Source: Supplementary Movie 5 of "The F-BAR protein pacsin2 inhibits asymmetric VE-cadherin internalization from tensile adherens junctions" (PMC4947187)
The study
The authors use cultured human umbilical vein endothelial cells (HUVECs) to ask what pacsin2, a protein that binds curved membranes, does at junctions built on VE-cadherin. They focus on focal adherens junctions (FAJs), interrupted junction fragments that lie perpendicular to the cell border and connect to pulling actin bundles, as opposed to linear adherens junctions.

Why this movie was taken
It is part of the live imaging of pacsin2 during junction remodelling. HUVECs express, by lentivirus, pacsin2-GFP and α-catenin-mCherry (the marker for adherens junctions). No drug treatment is stated. Three panels, left to right: pacsin2-GFP in grey, α-catenin-mCherry in grey, and the merge with pacsin2 in green and α-catenin in red. Widefield, 63x oil objective, one frame every 30 s for 1 h 4 min; a clock is printed at top left. No scale bar is given.

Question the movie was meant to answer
Where is pacsin2 relative to α-catenin at the junctions, and how do its position and amount relate to any junction movement over time?

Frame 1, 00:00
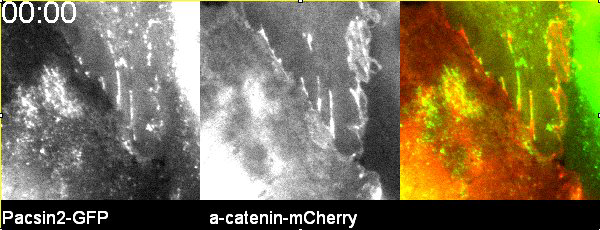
Endothelial cells hold a monolayer together through VE-cadherin, which couples via β-catenin to α-catenin and so to actin. Where actomyosin bundles pull end-on, junctions are drawn into FAJs; where tension runs along the border, they lie linear. Pacsin2's F-BAR domain binds curved membrane, and pulled junctions could supply such curvature as membrane is drawn into fingers or tubules. The movie asks whether pacsin2 joins these sites and whether its amount follows junction movement.

At the start, a narrow strip of cell lies between two different contacts. On its left border α-catenin is broken into short fragments, and several long, nearly parallel streaks run into the strip, as expected of FAJs under directional pull. On its right border α-catenin forms a looped mesh, probably where neighbouring membranes overlap. Pacsin2 already lines the long streaks, overlapping α-catenin along much of their length but extending beyond it on one, while it is only patchy on the mesh. It therefore seems to favour some junctions over others.

The left cell also holds a dense pacsin2 cluster of dots and short threads, probably endosomal or Golgi-associated membrane. Expression varies between cells: the far-right cell is very rich in pacsin2-GFP but poor in α-catenin-mCherry. One frame cannot show pulling or direction of movement.

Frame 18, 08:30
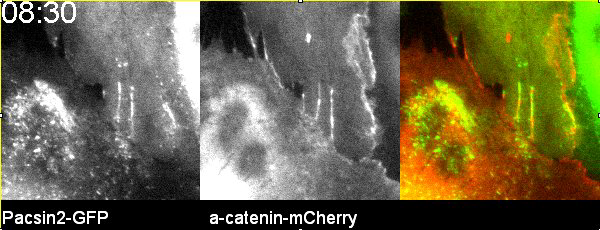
The left cell is pulling away from the strip, and their contact is failing piece by piece. Its far edge, beside a sliver of cell-free space present at the start, draws back along the strip's border and enlarges that space into a large gap, dark in both channels. A separate small hole opens in the border itself by 01:00–01:30 and becomes a slit beside the gap. A second hole opens beside the streaks from about 05:30. The left cell's edge turns jagged, with tethers still attached, as expected if contraction exceeds what weaker adhesions can hold. α-catenin stays on the strip's side of the gaps, but pacsin2 is sparse there.

Just beyond the gaps, the two longest FAJs persist almost in place. Pacsin2 now follows α-catenin closely on both, so its earlier overhang was transient.

On the right border, the lower mesh resolves into a line from about 03:00, probably as membrane overlap shrinks. Pacsin2 gathers there later, clearly by 07:00, while the remaining upper mesh loses its puncta. Pacsin2 therefore appears to join selected junctions during remodelling; whether this line is under greater tension cannot be told. Meanwhile, the left cell's lower right edge smooths and spreads outward.

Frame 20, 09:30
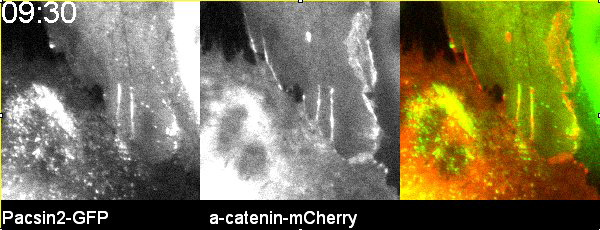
Pacsin2 and α-catenin come apart on the strip's right border. α-catenin keeps outlining the contact, while pacsin2 thins along the upper part of the line at 09:00 and has lost much of it by 09:30. It concentrates at the bend below, where the cluster is brightest at 09:00 and broader by 09:30. Pacsin2 at this site therefore turns over within a minute without the junction disassembling; the whole field is brighter at 09:30, but that cannot explain loss from one stretch. The cluster may be locally folded or tubulated membrane, or vesicles beside the junction; widefield cannot separate these.

At the strip's lower tip, α-catenin broadens into a band by 09:30, probably because the two cells now overlap there. Pacsin2 is not enriched in it, so new α-catenin contact alone does not recruit it. Just beyond, the left cell's outer edge has stopped spreading and drawn back slightly.

Along the large gap, the strip's margin fills a narrow cleft, and a pacsin2 spot appears on the nearby α-catenin fragment. The two long FAJs hold their position and their pacsin2.

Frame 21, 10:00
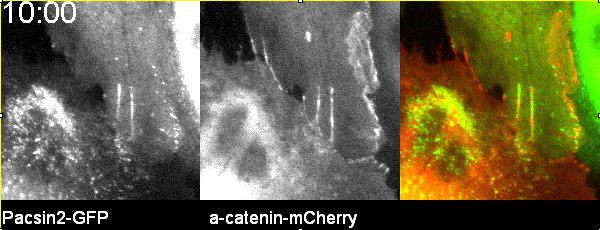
Pacsin2 rearranges on the strip's lower right border within 30 s while the α-catenin line beneath it stays continuous. The dense cluster at the bend has broken up into separate beads strung along the junction, and a few more puncta sit on the line above it. This fits pacsin2 assembling on small, short-lived patches of curved membrane, though moving vesicles could look the same.

The α-catenin band at the strip's tip is a thin line again, so the overlap inferred at 09:30 was very brief, as a ruffling edge would produce. The left cell's α-catenin haze around two dark ovals, probably nuclei, is dimmer, but every cell loses about a sixth of its brightness in both channels and returns to its 09:00 level. This is a change in illumination, so it reports neither protein loss nor a focus shift, and it does not account for the cluster changing shape.

The pacsin2 spot beside the large gap has gone while its α-catenin fragment remains. The two long FAJs keep their pacsin2 and position, and the gaps barely change.

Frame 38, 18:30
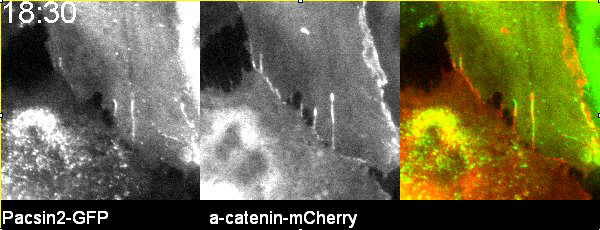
The left cell keeps retreating, and its contact with the strip now tears around the FAJs themselves. Its edge and perinuclear pacsin2 cluster withdraw together as the large gap grows, while the small hole gives way to a row of gaps separated by α-catenin-rich bridges. A dim neighbour begins to edge into the large gap from about 14:00. The left of the two long FAJs shortens to a stub between 14:00 and 18:30, with pacsin2 partly shifted beyond its inner end. Its neighbour survives, still coated along its length, as both slide slightly toward the left cell. Pacsin2 also appears on a short perpendicular α-catenin fragment beside the large gap, fitting a preference for pulled sites.

On the other side, the strip's lower corner spreads outward as the left cell's edge draws back beneath it, opening a notch at the tip by 16:30. The bent border straightens and the mesh narrows, probably from rising tension or less overlap. Both proteins brighten at the corner from 15:30, so a thick ruffle or overlap may explain much of it. From about 17:30 pacsin2 also forms a nearly continuous line on the straight border above the corner, so coating is not confined to FAJs. A pacsin2 thread reaches inward by 18:30, possibly a membrane tubule.

The α-catenin band at the tip returned at 10:30 and thinned by 12:30, so overlap there comes and goes.

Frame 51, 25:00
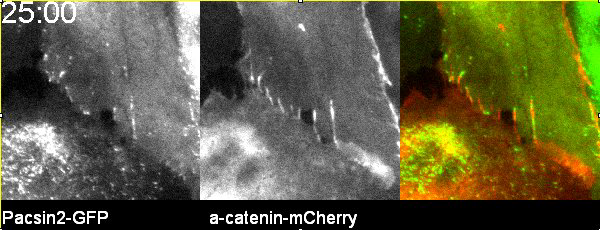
The left cell's body keeps retreating at much the same pace, but cell edges now advance into the gaps and start to close them. The dim neighbour spreads farther into the large gap from above, and by 24:00 the left cell pushes a ruffled edge into it from below even as its perinuclear pacsin2 cluster moves away. The row of small holes shrinks to mainly one, beside the long FAJs.

Between these gaps, the contact is still drawn toward the left cell. Its nearly continuous α-catenin line breaks into a series of short, slanted fragments by 23:00–25:00, resembling a linear junction being remodelled into FAJs, probably under pull. Pacsin2 appears on several fragments; at the uppermost it forms a brief loop at 20:30–22:00. The shortened FAJ strengthens in α-catenin, while pacsin2 stays mainly on its inner end; its neighbour stays coated.

At the strip's tip, the cell-free notch closes by 22:00, with a short-lived pacsin2 cluster on the edge at 22:30–23:00. α-catenin then broadens into a band by 25:00 on the strip's side of the old contact line, so the left cell's edge has probably slid across the strip. Pacsin2 is only diffuse there.

On the right border, the mesh narrows further. Pacsin2 still lines much of the straight stretch below it, a linear junction.

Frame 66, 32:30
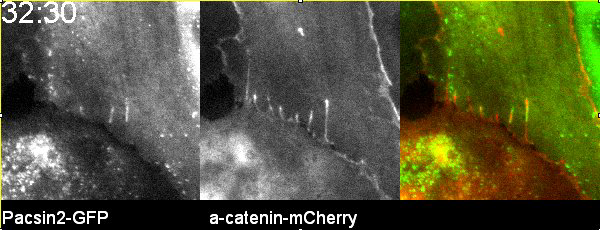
The strip now helps close the large gap from its own side, while the left cell's body and the FAJ row continue to move away together. The strip's ragged margin becomes a broad protrusion from about 29:00, and by 32:30 a thin α-catenin line follows its front, probably marking new contact with the dim neighbour. Part of the gap remains open, while the hole beside the long FAJs closes almost completely by 30:00.

Pacsin2 peaks during this spreading: a short streak on the free edge at 27:30, curved threads at the strip's base at 29:00–31:00, and a brief patch at the protrusion's tip at 30:00, where α-catenin also rises, so a ruffle could explain it. Only faint dots mark the new line. A beaded row instead lies along a long α-catenin streak near the former margin, a FAJ that lengthens as its outer end follows the left cell.

The slanted fragments persist as a row of short FAJs, only some coated. By 32:30 the left long FAJ carries pacsin2 along more of its length, while its neighbour keeps pacsin2 mainly on its inner half although its α-catenin reaches farther out. At the tip, the band thins again by 27:30.

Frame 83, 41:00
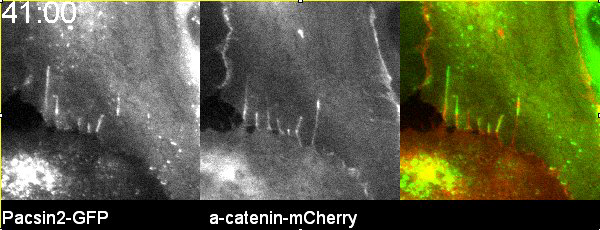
The left cell continues its retreat, with its perinuclear pacsin2 cluster moving away from the strip, and the contact follows instead of tearing. The whole row of FAJs keeps being drawn toward the left cell at roughly its earlier pace, so these junctions are probably bearing its pull.

Pacsin2 loads onto FAJs that already exist and are already moving. On the long streak beside the large gap, scattered beads give way to a continuous coat between 35:30 and 37:00, and the next FAJ is coated soon after. By 41:00 all but one of the row carry some pacsin2. Since the row has not clearly sped up, movement alone does not set when the coat forms. On the long streak, the coat reaches inward past most of the α-catenin, and on the FAJ at the other end it covers only the inner part. These are the trailing ends of the moving junctions, where pull could draw strip membrane into tubules; in other HUVEC work pacsin2 with EHD4 and MICAL-L1 forms tubular recycling membrane at this rear side (PMC8110786).

By contrast, the strip's new contact with the dim neighbour becomes a jagged α-catenin line with little pacsin2. The large gap remains open below it.

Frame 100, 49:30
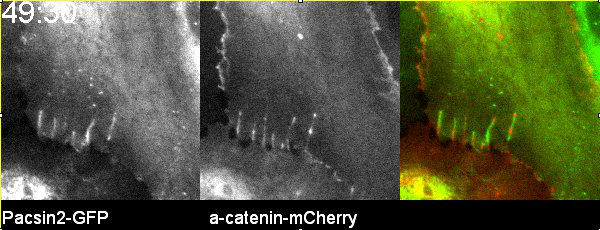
The left cell keeps retreating, its perinuclear pacsin2 cluster moving away, and the FAJ row follows as the strip's edge is drawn after it. The contact is strained: small dark gaps open between the FAJs' outer ends by 45:00 and more appear toward the strip's tip, yet most FAJs hold.

Pacsin2 travels with the moving FAJs but turns over on them. On the long streak beside the large gap, its inner end advances faster than the outer end, so coat and α-catenin both shorten, weakening the idea of a steadily lengthening tubule. The next FAJ loses its hooked coat by 42:30 and regains a fainter one, while its α-catenin persists. The slanted FAJ gains a longer, curved coat from 45:00 just as its α-catenin fades along the middle, leaving an inner spot and an outer fragment by 48:30. Its coat therefore strengthens where adhesion protein thins. At the row's far end, the coat dims slightly around 46:30–48:00, then reaches the inner two thirds of the FAJ, with α-catenin gathered into two bright spots, one at each end of the coat.

At 48:00 a beaded pacsin2 cluster lines the strip's edge between FAJs, becoming a thin angled thread by 49:30, possibly folded membrane. The contact near the tip fragments into α-catenin spots with little pacsin2.

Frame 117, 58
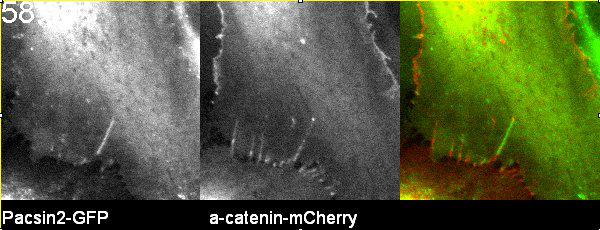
The left cell keeps retreating, its perinuclear cluster almost out of view, and the FAJs respond differently to the continuing strain. Pacsin2 leaves most of the row between 51:00 and 52:30. The long streak and its neighbours keep their α-catenin, so losing the coat does not immediately dismantle a FAJ. The slanted FAJ had already lost most α-catenin from its middle beneath a strong coat; once that coat goes, by 52:00, only a short inner remnant and a faint outer piece remain, so it has probably parted. Here the coat outlasted the α-catenin. Since one FAJ stays sharply coated, focus alone cannot explain the loss.

That survivor, at the row's far end, lengthens: its inner end shifts little while its outer end follows the left cell. Pacsin2 extends outward along it, filling the stretch between a lasting inner α-catenin spot and the α-catenin that moves off with the outer end, as expected if pull draws out a membrane fold or tubule.

By 54:00 a bright pacsin2 cluster appears without matching α-catenin where the strip protrudes into the large gap. At 54:30 it sweeps down beside the long streak, then fades by 56:30, probably ruffled or internalising membrane. Toward the tip, the widening row of gaps is bridged by short perpendicular α-catenin fragments with little pacsin2.

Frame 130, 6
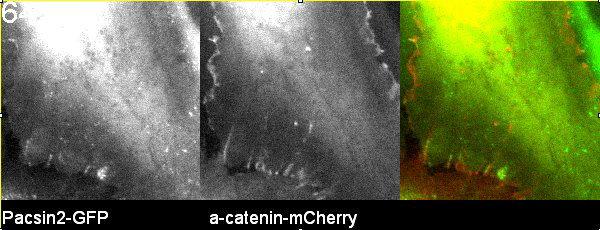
The last heavily coated FAJ gives way in the final two minutes, while the strip is still being drawn after the left cell. Its pacsin2 coat stays continuous until 62:00, already brightest toward the outer end. By 62:30 it is fainter at the inner end, and by 63:30 almost nothing remains along the shaft. The coat is thus lost from the trailing end outward. α-catenin outlasts it there as a beaded trail, then is reduced by 64:00 to an inner remnant with faint beads and short pieces at the contact. A pacsin2 cluster grows at the strip's edge near the former outer end, over diffuse α-catenin, as expected if a stretched fold or tubule collapsed into ruffled or internalising membrane. The whole field brightens in both channels at 62:30, so the coat's disappearance cannot be dimming, and nearby FAJs keep sharp pacsin2.

At the row's opposite end, the long streak regains only a faint, patchy coat, clearest at 60:00–61:00, and a gap opens beside its outer end by 62:30. Short FAJs between them regain pacsin2 too, mostly in part. The strip's right border turns jagged with little pacsin2. Pacsin2 thus repeatedly visits moving, probably pulled FAJs rather than marking α-catenin everywhere.

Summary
VE-cadherin junctions, marked by α-catenin, hold endothelial cells together against actomyosin pull. Where pull is end-on, they become perpendicular FAJs, and membrane drawn out there could offer pacsin2 the curvature it binds. Force was not measured, so pull is inferred from movement. At 00:00 pacsin2 already coated long FAJs between a left cell and a strip-shaped neighbour. The contact was drawn after the left cell throughout the hour, and that cell's body retreated steadily from about 08:00. To 18:30 the contact tore into gaps; of the two best-coated FAJs one held and the other shrank to a stub. From about 20:00 to 32:30 cell edges spread back into the gaps while the cell body kept retreating, and a nearly continuous junction became a row of short, slanted FAJs. This row gained pacsin2 by 41:00 and carried it through 49:30. Coats then dropped from most of the row (51:00–52:30). The longest-coated survivor stretched, then lost its coat and broke to an α-catenin remnant (62:00–64:00), while other FAJs regained some pacsin2.

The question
Partly answered. Pacsin2 overlaps α-catenin selectively: it coats many FAJs but is sparse on much of the meshed or newly formed contact (10:00, 41:00, 49:30). It is not exclusive to FAJs, since it also lined a straight stretch of the right border from about 17:30 to 27:00. On moving FAJs it can cover mainly the inner, trailing part or extend past α-catenin (32:30–41:00), though sometimes it coats the full length. The row gained its fullest coats at 35:30–41:00 without clearly speeding up, and coats fell at 51:00–52:30 during continued movement. Recruitment therefore occurs on moving junctions, but its amount does not simply follow their speed. One field, uneven expression and step changes in brightness prevent quantification, and nothing here tests whether pacsin2 protects junctions.

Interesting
First, pacsin2 leaves and returns while α-catenin persists (42:30; 51:00–52:30, then 60:00 onward, more faintly). The coat may follow transient membrane shape rather than junction presence. I am fairly confident of the turnover, less of its cause. Photobleaching plus TIRF imaging with a membrane marker, and curvature-binding mutants, would test this.

Second, two FAJs lost α-catenin along the shaft under a strong coat (45:00–51:00 and 50:00–62:00), keeping an inner α-catenin spot, and both parted as the coat went. In one, a pacsin2 cluster then grew near the outer end. This could be a tubule taking up junction membrane and then collapsing. Other HUVEC work places pacsin2 in a tubular recycling compartment at the rear of such junctions, on the follower cell's side (PMC8110786), which fits coats lying within the strip. Confidence in the order is moderate, in internalisation low. Correlative electron microscopy and VE-cadherin antibody-uptake imaging could decide.

Third, short perpendicular α-catenin fragments bridging gaps near the strip's tip carried little pacsin2 (around 58:00). Orientation alone may not suffice; junction age, tension or which cell supplies the membrane may matter. Confidence is moderate. VE-cadherin tension sensors, acute myosin inhibition and mosaic expression, with only one neighbour labelled, would separate these.

